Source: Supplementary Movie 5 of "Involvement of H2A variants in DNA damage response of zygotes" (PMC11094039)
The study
The authors made mice lacking the histone variant H2AX or TH2A, expose one-cell embryos (zygotes) from them to γ-rays in the G2 phase of the first cell cycle, and test what each variant does in the response to DNA damage.

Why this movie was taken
It compares wild-type and H2AX-deleted zygotes with and without a high dose. Living embryos in culture are filmed with a CytoSMART Lux2 device; the images are greyscale, with no fluorescent marker. Four boxed rows are labelled, top to bottom: WT 0 Gy, XKO 0 Gy (green boxes), WT 10 Gy, XKO 10 Gy (red boxes). XKO means H2AX-deleted: oocytes from H2AX-knockout females fertilised in vitro with wild-type sperm. Each row shows round compartments holding a few embryos each; a partial row at the bottom is unlabelled. Box colours mark dose only; icons at the left are not data. Images every 15 min, from 13 to 60 hours post-insemination (HPI). No scale bar or running clock is visible in the frames supplied.

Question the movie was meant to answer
When does each embryo make its first division, and does the timing differ with genotype or dose?

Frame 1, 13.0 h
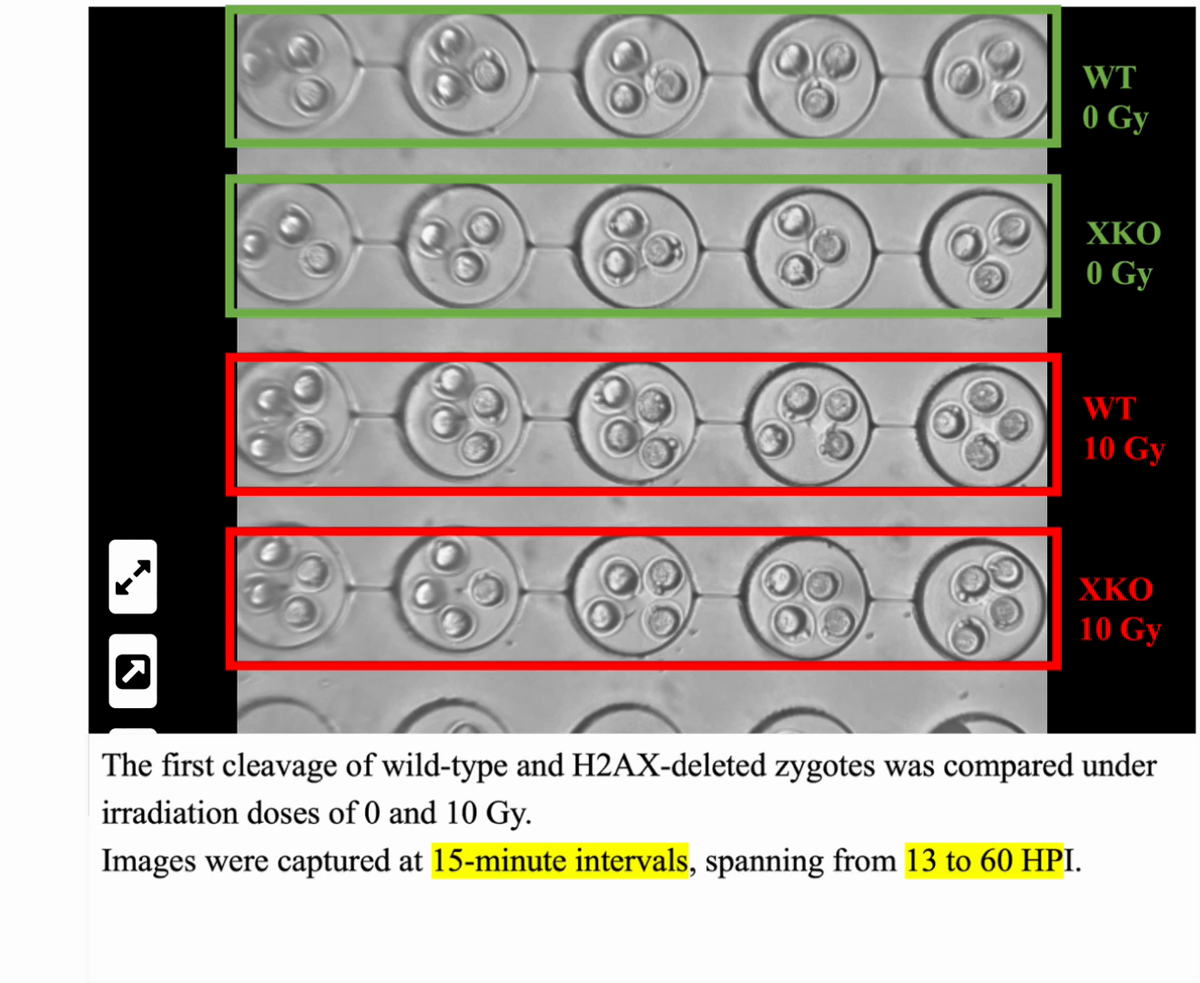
Each compartment holds three or four mouse zygotes, and each zygote is a fertilised egg still carrying its maternal and paternal genomes in separate pronuclei. In all four groups the embryos are still single cells: one undivided, rounded cytoplasm inside a zona pellucida, with small spheres beside many of them that are most likely polar bodies. No cleavage furrow is visible, and the grainy cytoplasm does not let me score pronuclei reliably, so G2 is taken from the study design rather than seen.

Normally, CDK1–cyclin B activation ends G2, the pronuclear envelopes break down, the two chromosome sets gather on the first mitotic spindle, and the cell cleaves in two. In other cells, γ-ray breaks activate ATM, which phosphorylates H2AX; the resulting γH2AX holds repair and signalling proteins such as MDC1 at the break, while checkpoint kinases restrain CDK1. Early embryos rely on egg stores, so the knockout mother should leave the zygote little H2AX, although the sperm brings a wild-type gene copy.

The test is whether 10 Gy delays cleavage and whether that delay needs H2AX. The irradiated zygotes look as intact as the controls, which sets a common one-cell baseline; damage and checkpoint activity are not visible here.

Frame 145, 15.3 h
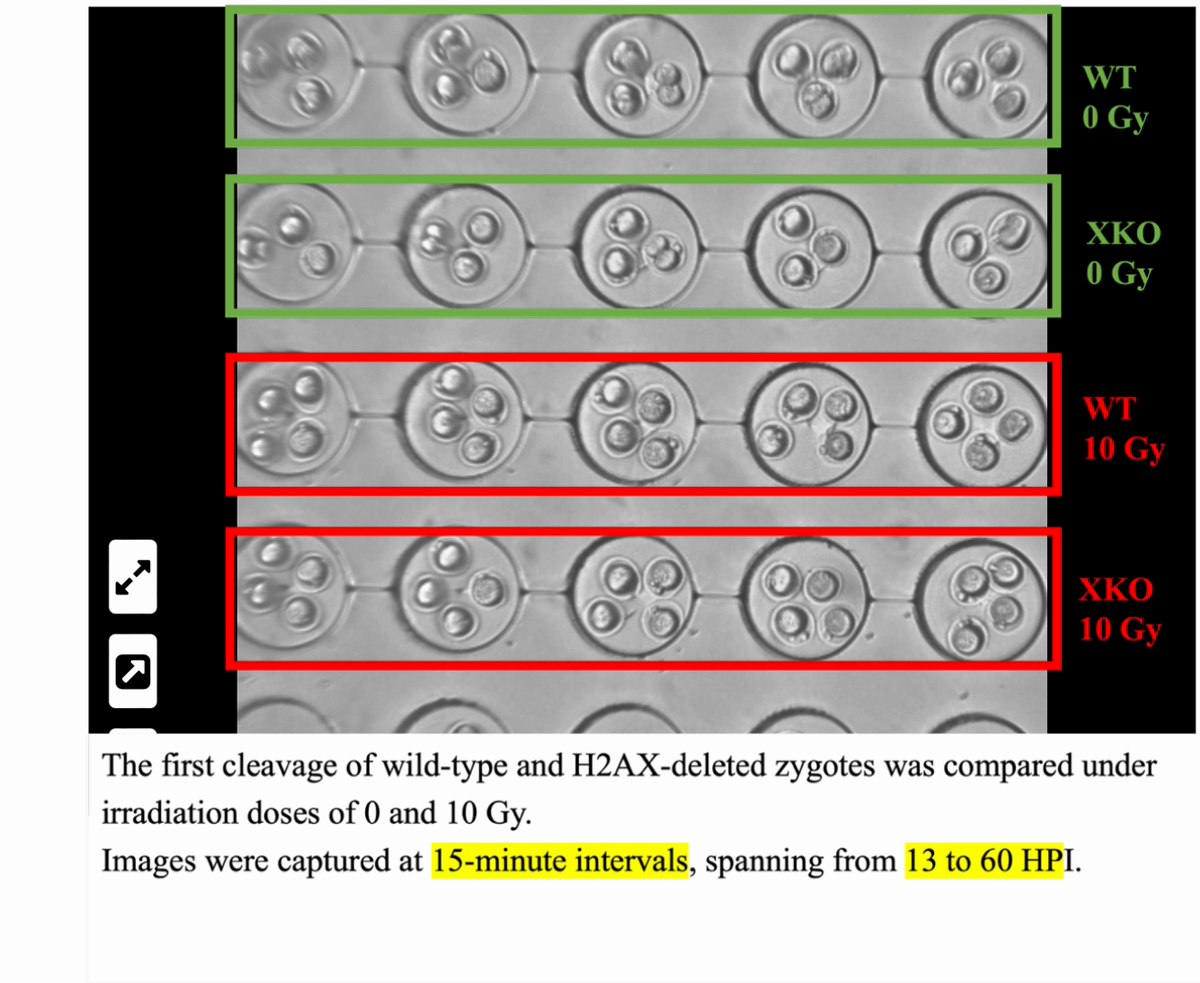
The unirradiated zygotes have begun leaving G2 and completing their first mitosis, while the irradiated ones have not. From about 14 h in WT and 14.5 h in XKO, individual embryos elongate and become two blastomeres inside an unchanged zona. By 15.3 h about nine of fifteen WT embryos have cleaved but only three of fifteen XKO, though the out-of-focus ones are hard to score. Neighbours in the same compartment remain single, so each zygote presumably crosses its own CDK1 threshold. H2AX is evidently not essential for an undamaged first division. The WT lead could come from insemination timing, oocyte quality or a mild effect of H2AX loss, and with so few embryos it is only suggestive.

In both 10 Gy groups I see no furrow or two-cell embryo, which fits checkpoint restraint of CDK1. XKO zygotes hold too, so the early delay probably does not need H2AX. In other mouse cells, H2AX loss weakens the G2 checkpoint at low doses but largely spares it at high ones, where ATM/ATR–CHK1/CHK2 signalling suffices. Whether the hold lasts equally long is still open.

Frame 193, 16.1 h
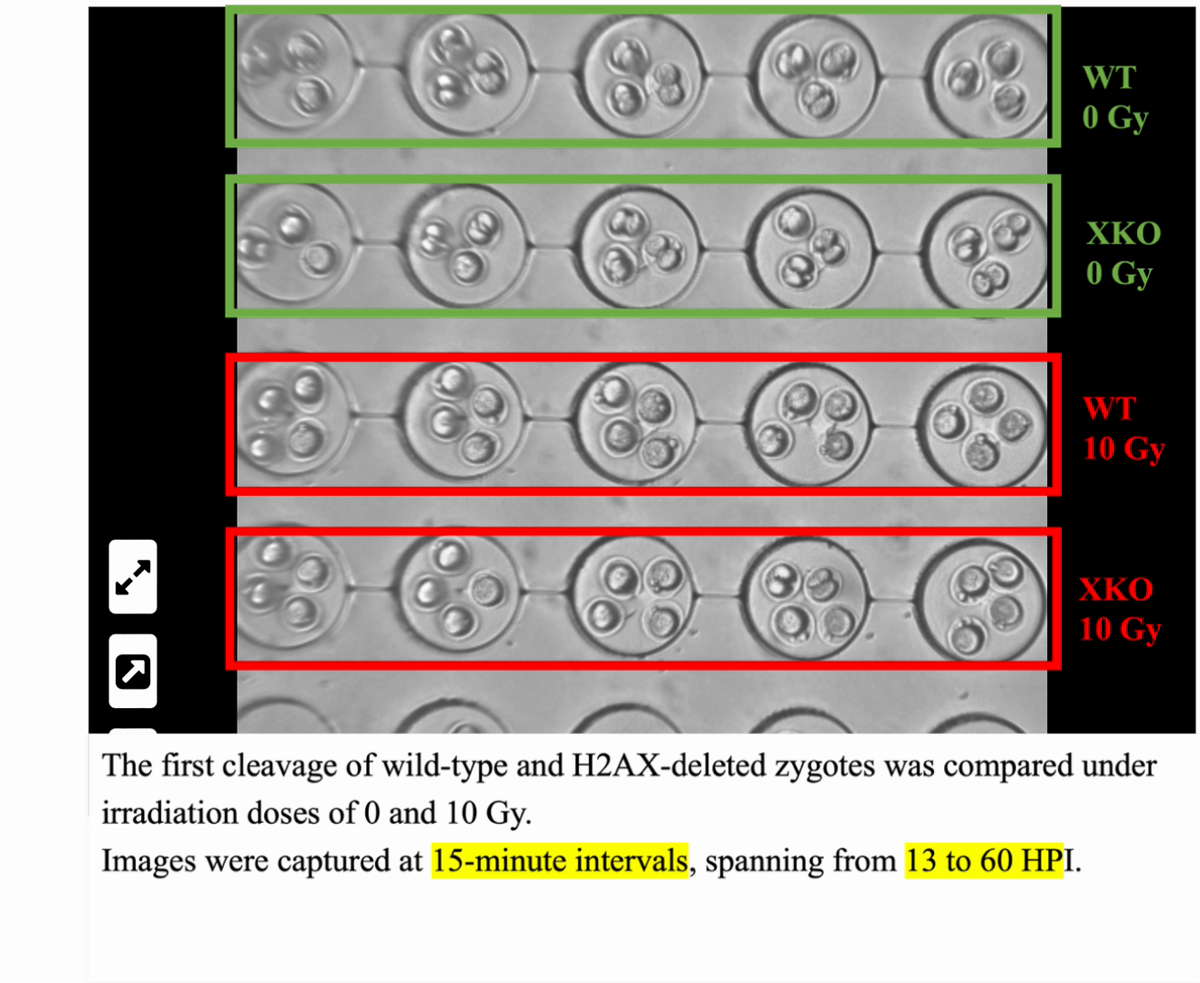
Most unirradiated XKO zygotes have now completed mitosis and cytokinesis. Between about 15.5 and 16.1 h eight XKO embryos change from one rounded cell to two blastomeres, each within one or two captures, and about four more WT embryos do the same. That leaves roughly eleven of fifteen XKO embryos and thirteen or more WT in two cells, so XKO runs the same division less than an hour behind. A shift that small does not show a need for H2AX in the undamaged cycle.

The more telling change is in the irradiated XKO group: at 16.0 h two zygotes in one compartment become two-lobed with a clear boundary, while I see no division in WT 10 Gy. My earlier reading that the delay probably does not need H2AX is now weaker. Without γH2AX to hold MDC1 and amplify ATM signalling, some zygotes may fail to sustain the hold on CDK1. Two embryos cannot establish this, however; they may simply have been closest to mitosis when irradiated, and cleavage does not show that their breaks were repaired.

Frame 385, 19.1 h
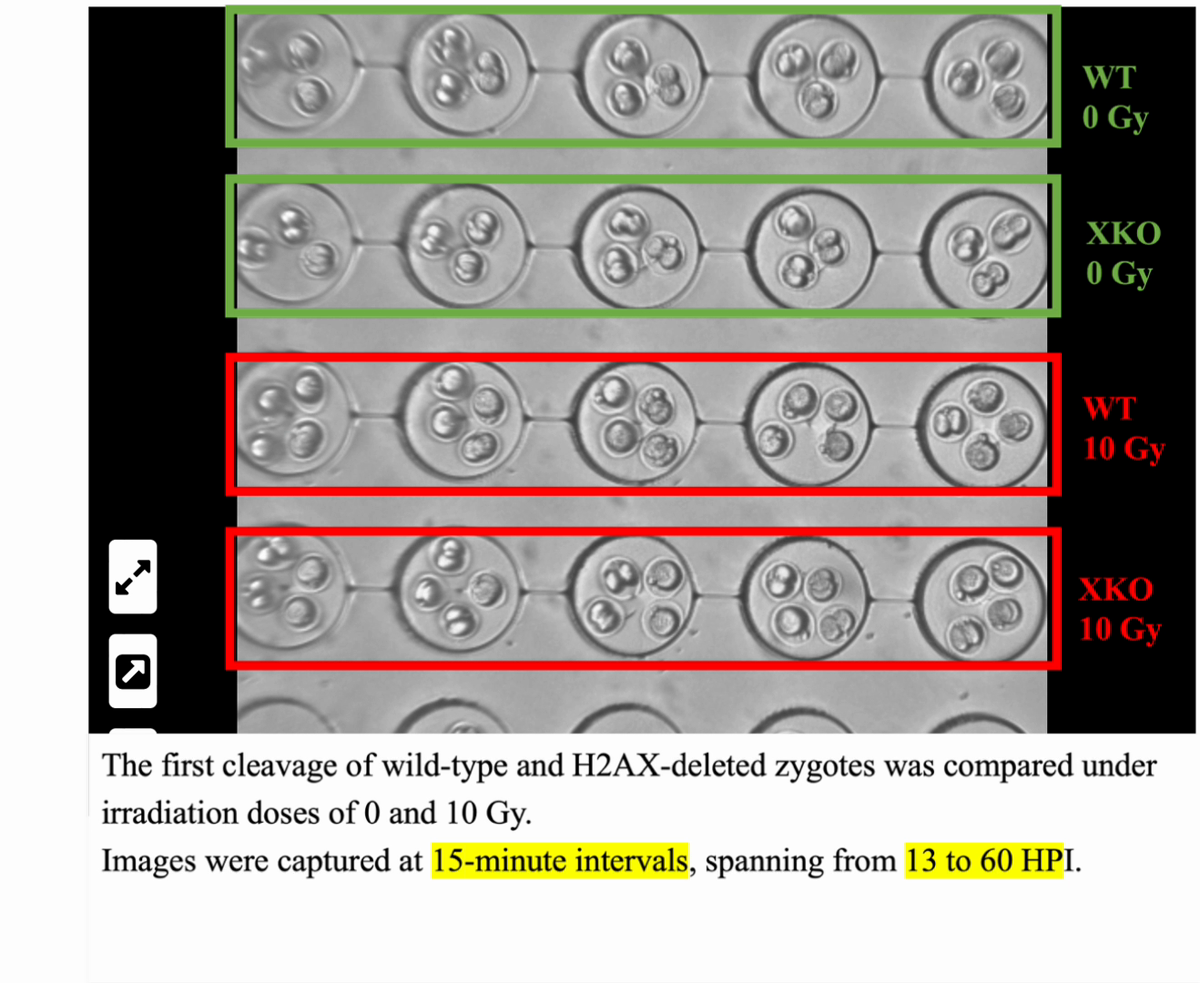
The checkpoint hold is now failing faster in irradiated XKO zygotes than in irradiated WT. From about 16.5 h XKO embryos cleave one after another in every compartment, so that by 19.1 h about eleven of twenty are two-lobed. The pair seen at 16.1 h stays divided; in one of them the blastomeres now overlap, with the boundary still visible. WT 10 Gy shows only three convincing cleavages, between about 18.0 and 19.0 h. A few zygotes of each genotype change shape without giving two clean cells: one XKO embryo becomes lobed near 17.4 h and is rounding up again by 19 h, and two or three WT embryos turn irregular from about 18 h. They may have entered mitosis and failed to finish cytokinesis, or be fragmenting.

This spread strengthens the idea that H2AX helps sustain G2 arrest. Unirradiated XKO runs slightly behind WT, its last embryos cleaving near 17.5 h, so a faster basal cycle is an unlikely explanation. Probably, without γH2AX–MDC1 amplification, ATM signalling falls sooner below the level that restrains CDK1. Several XKO zygotes still hold, so H2AX-independent signalling presumably contributes; CHK1 is a candidate, since inhibiting it speeds the first cleavage of mouse zygotes (PMC7574881).

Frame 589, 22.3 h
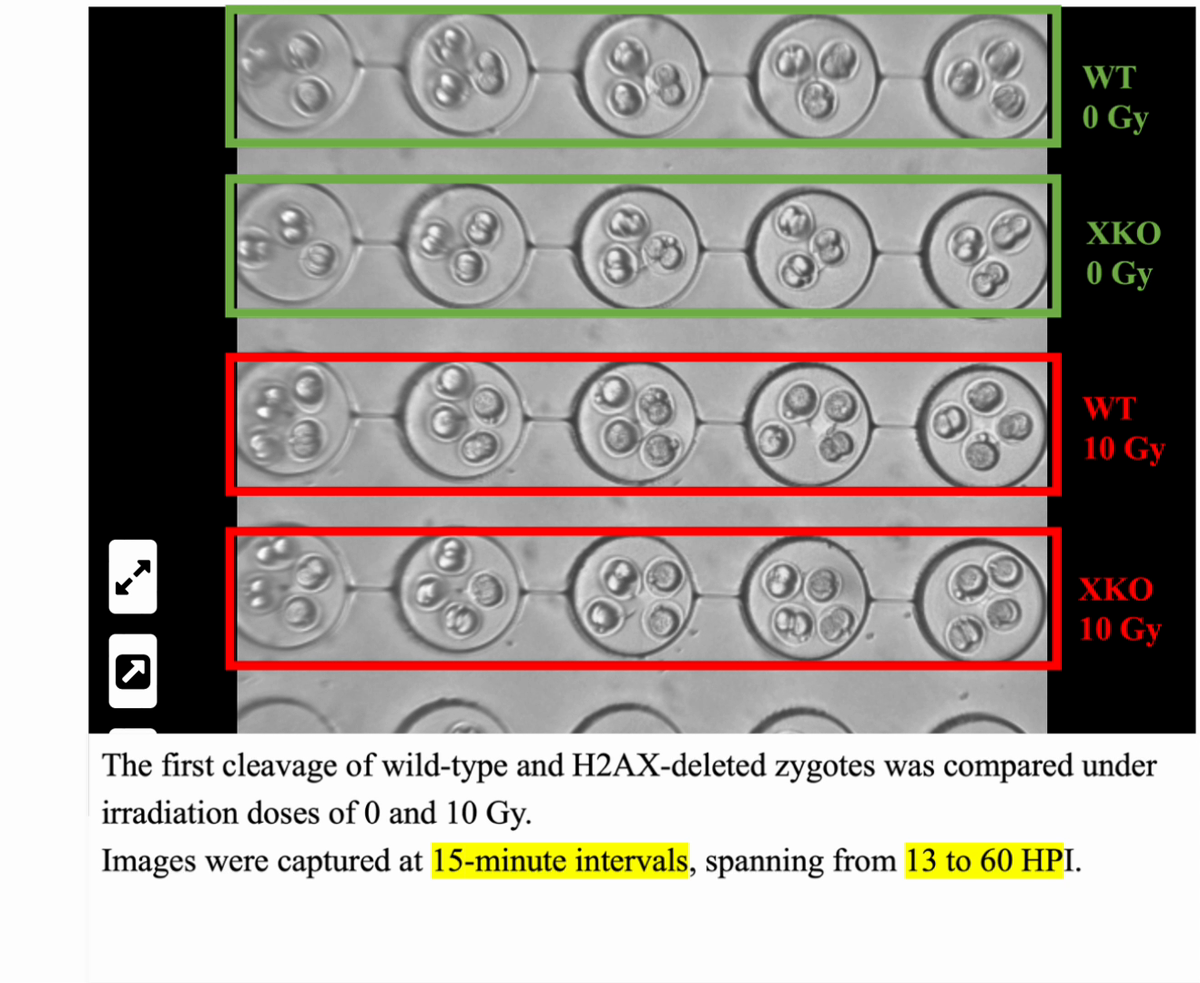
The checkpoint hold is now giving way in irradiated WT zygotes too. Three WT 10 Gy zygotes cleave between about 19.4 and 20.5 h and another out-of-focus one is dividing at about 22.3 h, bringing WT to six or seven clear cleavages of twenty. Irradiated XKO adds two, near 19.8 and 21 h, for about twelve. The difference so far is therefore mainly one of timing, with XKO a couple of hours ahead, although fewer WT zygotes have been released.

Some zygotes do not keep the division they started. In XKO, two embryos that were lobed at about 18.5–19 h lose their boundary and look single again, and an irregular WT embryo also rounds up. A furrow that regresses after mitosis would explain this, perhaps because broken or bridged chromosomes obstruct it, but no chromatin is visible.

WT release could mean that enough breaks were repaired for ATM/ATR–CHK1/CHK2 signalling to fall, or that CDK1 overcame a checkpoint that was still active; cleavage timing cannot separate these. Several single cells remain in both irradiated groups.

Unirradiated embryos stay two-cell, as expected: in mouse, the second cycle is long and includes major activation of the embryonic genome.

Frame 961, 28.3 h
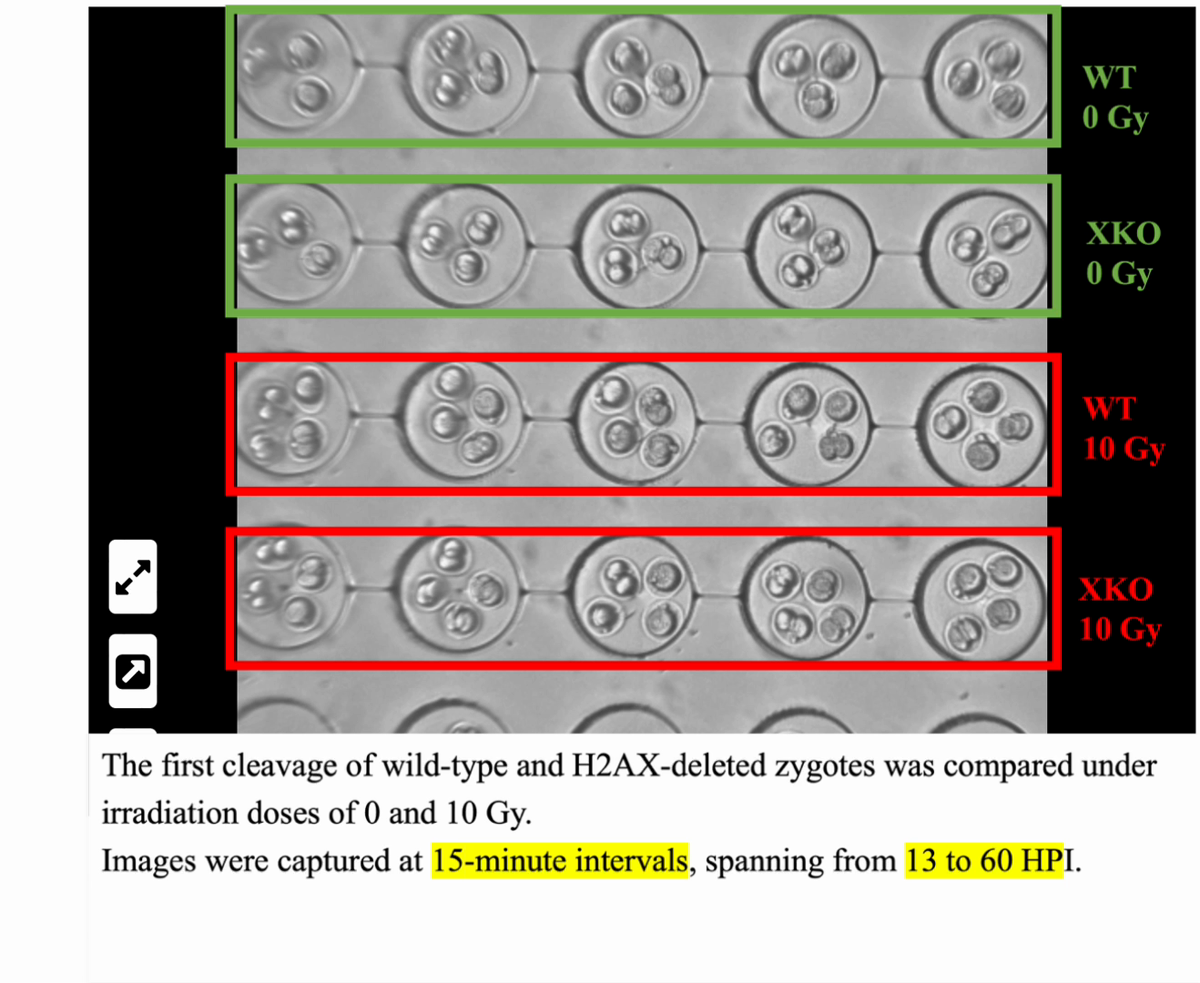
The release from G2 arrest has stopped in both irradiated groups. Over these six hours I find no new cleavage in either genotype, and the WT embryos that divided by 22.3 h only settle into clearer two-cell shapes. About ten WT zygotes have never cleaved, against about five XKO, roughly ten hours after the last unirradiated zygotes did. The embryos that were lobed and then rounded up still look single or uneven. So more XKO than WT zygotes escaped in this first period of release, as well as escaping sooner.

The remaining single cells probably either sustain checkpoint signalling from unrepaired breaks or can no longer enter mitosis. They keep a rounded outline without obvious lysis, but shape alone does not establish viability. That some are XKO suggests H2AX-independent signalling can hold a long arrest.

Unirradiated embryos of both genotypes stay two-cell with little change, consistent with mouse's long second cycle. Irradiated two-cell embryos also persist, so whether their inherited damage blocks the next division remains untested.

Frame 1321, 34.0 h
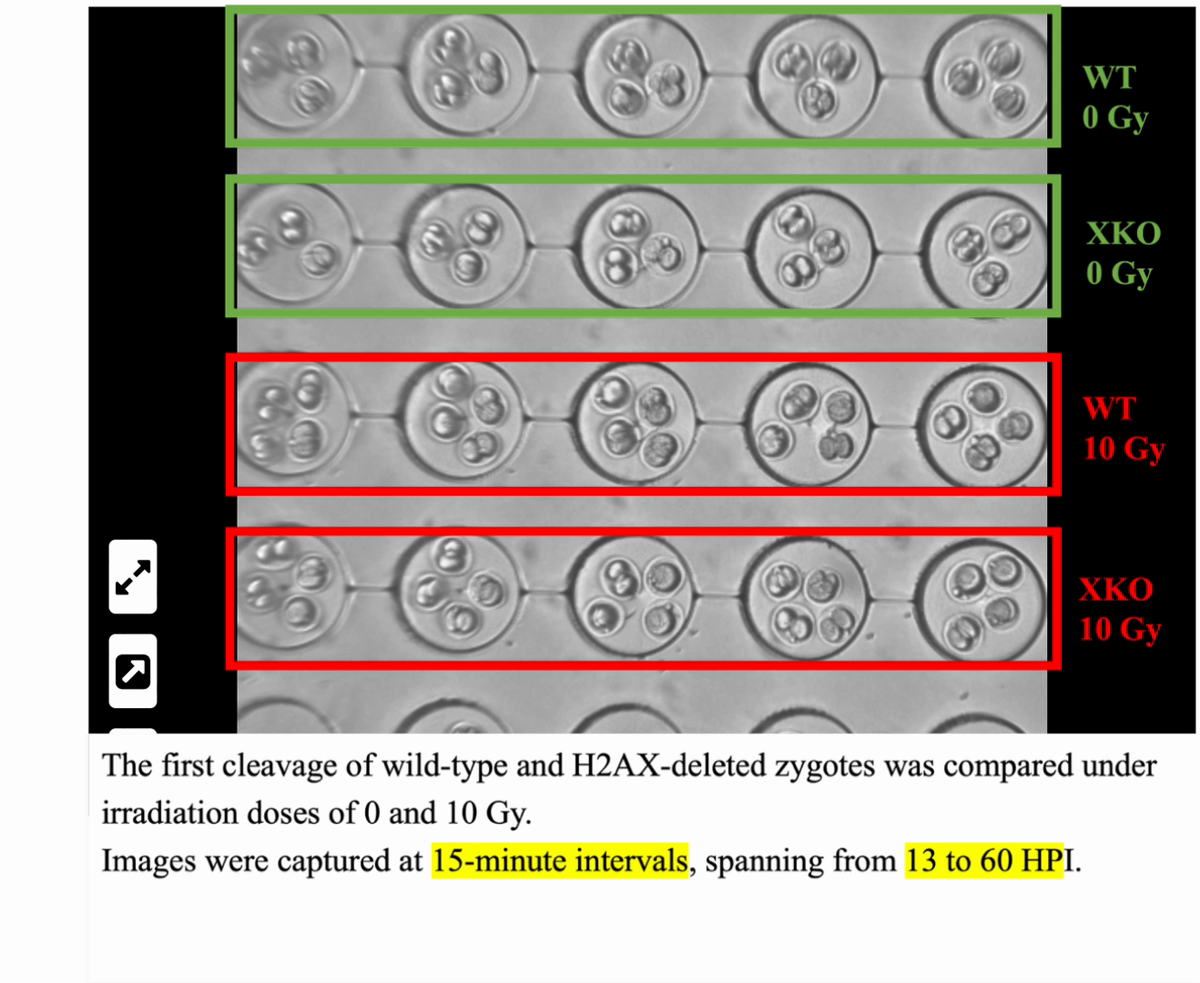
A second period of release from G2 has begun, and so far only in irradiated WT. After more than seven hours with no cleavage, one round WT zygote becomes two blastomeres near 30 h, another near 31.5 h, and about five more change between 32 and 34.0 h. Four of the seven make two clear cells; the others look ring-like or uneven, so incomplete cytokinesis is possible. I see no first cleavage in irradiated XKO, and its five undivided zygotes stay round. Long-held WT cells evidently kept a working mitotic machinery, consistent with slow repair or gradual checkpoint adaptation. My 28.3 h statement that release had stopped was premature for WT.

Unirradiated embryos are well into their second mitosis. One WT embryo subdivides near 31 h, and by 34.0 h roughly ten of fifteen WT embryos and three XKO have gained boundaries, about 17 to 19 h after their own first cleavage. WT keeps the small lead it had in the first division.

One irradiated XKO embryo that cleaved at 16 h also gains a new boundary near 34 h, about 18 h later. If this is true cleavage, that two-cell embryo kept an almost normal cycle despite 10 Gy.

